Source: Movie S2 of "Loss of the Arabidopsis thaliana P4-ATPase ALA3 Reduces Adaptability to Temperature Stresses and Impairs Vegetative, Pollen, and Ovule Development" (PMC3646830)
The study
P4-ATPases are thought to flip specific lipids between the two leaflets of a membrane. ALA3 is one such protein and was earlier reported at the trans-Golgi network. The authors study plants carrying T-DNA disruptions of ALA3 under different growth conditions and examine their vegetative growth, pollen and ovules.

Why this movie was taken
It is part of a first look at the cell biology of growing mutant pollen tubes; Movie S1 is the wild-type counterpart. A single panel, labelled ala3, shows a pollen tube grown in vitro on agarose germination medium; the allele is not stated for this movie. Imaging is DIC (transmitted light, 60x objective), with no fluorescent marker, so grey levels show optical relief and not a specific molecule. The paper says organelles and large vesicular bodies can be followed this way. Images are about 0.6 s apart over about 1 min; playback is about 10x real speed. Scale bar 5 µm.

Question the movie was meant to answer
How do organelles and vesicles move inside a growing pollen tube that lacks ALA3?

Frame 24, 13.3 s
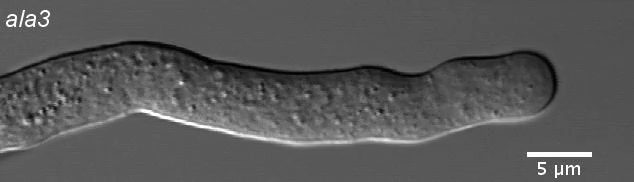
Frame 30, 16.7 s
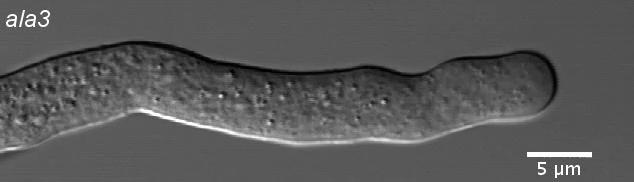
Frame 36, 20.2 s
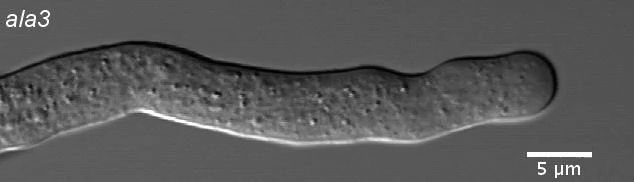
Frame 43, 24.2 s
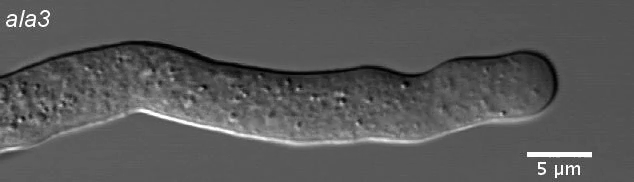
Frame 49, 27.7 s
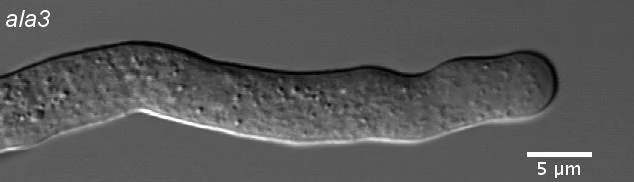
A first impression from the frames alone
Rows of small bodies keep re-forming along the same oblique line, contrary to chance crowding. The notes discount the rows because each one breaks up. Yet similar rows appear around 13-18 s, 25-31 s, 36-41 s and, less closely, 54-55 s, mostly within about 1 µm of one another and on much the same slope. The rows are tilted more steeply than the flanks, so going tipward they cross from the inner side toward the outer side. A persistent oblique or helical actin cable, or an ER strand, that organelles join and leave would explain why the rows recur while their members change. It could also explain why lane direction on the inner flank differs on the two sides of the bend.

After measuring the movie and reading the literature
Small bodies linger in a slow, crowded strip
In one mutant pollen tube, small bodies keep lining up in the same place because they linger in a slow, slightly slanted, crowded strip between moving streams; they form rows no more often than that crowding alone predicts, a wild-type tube also has a crowded strip, and why bodies gather there is untested.

What came out against the finding comes first. The rows are no commoner than crowding predicts: six or more bodies align at the proposed slope in 37 of 105 frames, against 63% in a density-matched null, and the test does find planted rows. Movement in the strip runs along 12-13°, not along its 25.5° line, and its parts do not move together. A wild-type tube has a crowded strip of similar strength. Actin and ER are unlabelled, so a static strand that merely holds organelles cannot be tested here.

The recurring place is real in this one tube. Averaging local contrast variance, the first reader's own test, gives a ridge about 5 µm long and 1 µm wide, 60% of the way from outer to inner wall. It is the strongest of 10,396 segments tested, keeps its place in 5 of 6 time windows, and shifts and fades in the last. It is only 5-8° steeper than the flanks. Drift or splicing does not explain it. Some bodies stay for up to 45 s, though most named row members cannot be tracked to the next row.

The strip is a slow place. Tipward of the bend, the outer half streams to the tip and the inner half returns; the return lane fades to almost nothing rearward, so lane direction on the inner flank does differ across the bend, as the reader said. Of 20 position bins with near-zero net velocity, 9 are crowded, against 2 of 76 others. Tracks in the strip are slowest, least straight and without preferred direction. When the strip faded, its mean speed rose (one event).

That is association, not cause. I had proposed that bodies pile up where the return flow stalls, but convergence of flow does not predict crowding (correlation -0.27), and in wild type the link between slowness and crowding vanishes once distance along the tube is removed. The tracker also favours slow bodies. Why bodies dwell there is untested.

The source paper reports slower, less straight vesicles and suggests a 'traffic jam', with no spatial map. Reverse-fountain streaming over opposed actin bundles is known. What remains new is the place and stability of one crowded strip in one mutant tube, which is of modest interest. Labelled actin, ER and organelles imaged together in depth, in many tubes, would decide.

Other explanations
(a) Persistent oblique/helical actin cable or ER strand holding or carrying the bodies (about 10%). For: stable slope a few degrees off the flanks, narrow width, long dwell. Against carrying: motion in the band is along 12-13° (R 0.45-0.53), not 25.5°; three band segments do not move together (r 0.09-0.16, p 0.2-0.4); no excess alignment within frames; the band stops at about x 80. Anchoring to a static strand is not excluded: needs actin or ER label in depth, which cannot be run here.
(b) A few long-resident bodies dominate a one-minute average, without any lasting zone (about 12%). For: tracks to 45 s, only about five residence times per movie. Against: band present in 5 of 6 windows with partly new members.
(c) Focus or DIC gradient exaggerating crowding in the rear shank (about 3%). Against: real movement, no drift, differently placed wild-type band.
(d) Chance rows within the band: favoured as account of the rows themselves.

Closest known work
Nearest: PMC3646830 (source, passages opened): same movie, slow and less straight vesicles, 'traffic jam'. Left as new: only the position, slope and one-minute stability of one crowded strip. PMC6556835 (passages opened): cortical actin barbed ends face tipward, middle ones backward, giving reverse-fountain streaming; bundle angle to the axis increased in fim5 and plim2a plim2b. Same: lanes and oblique bundles as a known possibility; differs: labelled actin, no organelle strip. PMC6321563 (passages opened): shank bundles parallel to axis; cable loss alters reverse fountain. PMC10346980 (passages opened): Arabidopsis pollen-tube lipid droplets slow and wobble when actin is disrupted; no strip. PMC4404812 (passages opened): ala6/7 lacks the ala3 streaming defect. PMC4322846 (passages opened): helical refers to cellulose. Searches 21-23, 25, 26, 33 showed no paper on such rows or strips; the search covers titles and abstracts of open papers only.

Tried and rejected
Rows beyond chance: rejected (first null without spacing biased; one version timed out). Shared jiggle of band bodies, suggested by the kymograph: rejected. Pile-up by converging flow, my own first reading: not supported. Longer image-texture persistence in the band: only slightly higher, 0.16-0.05 vs 0.15 to -0.08 at 4-8 frames. ala3 specificity: not supported, as one wild-type tube also has a band. 10 s recurrence: not independently supported.

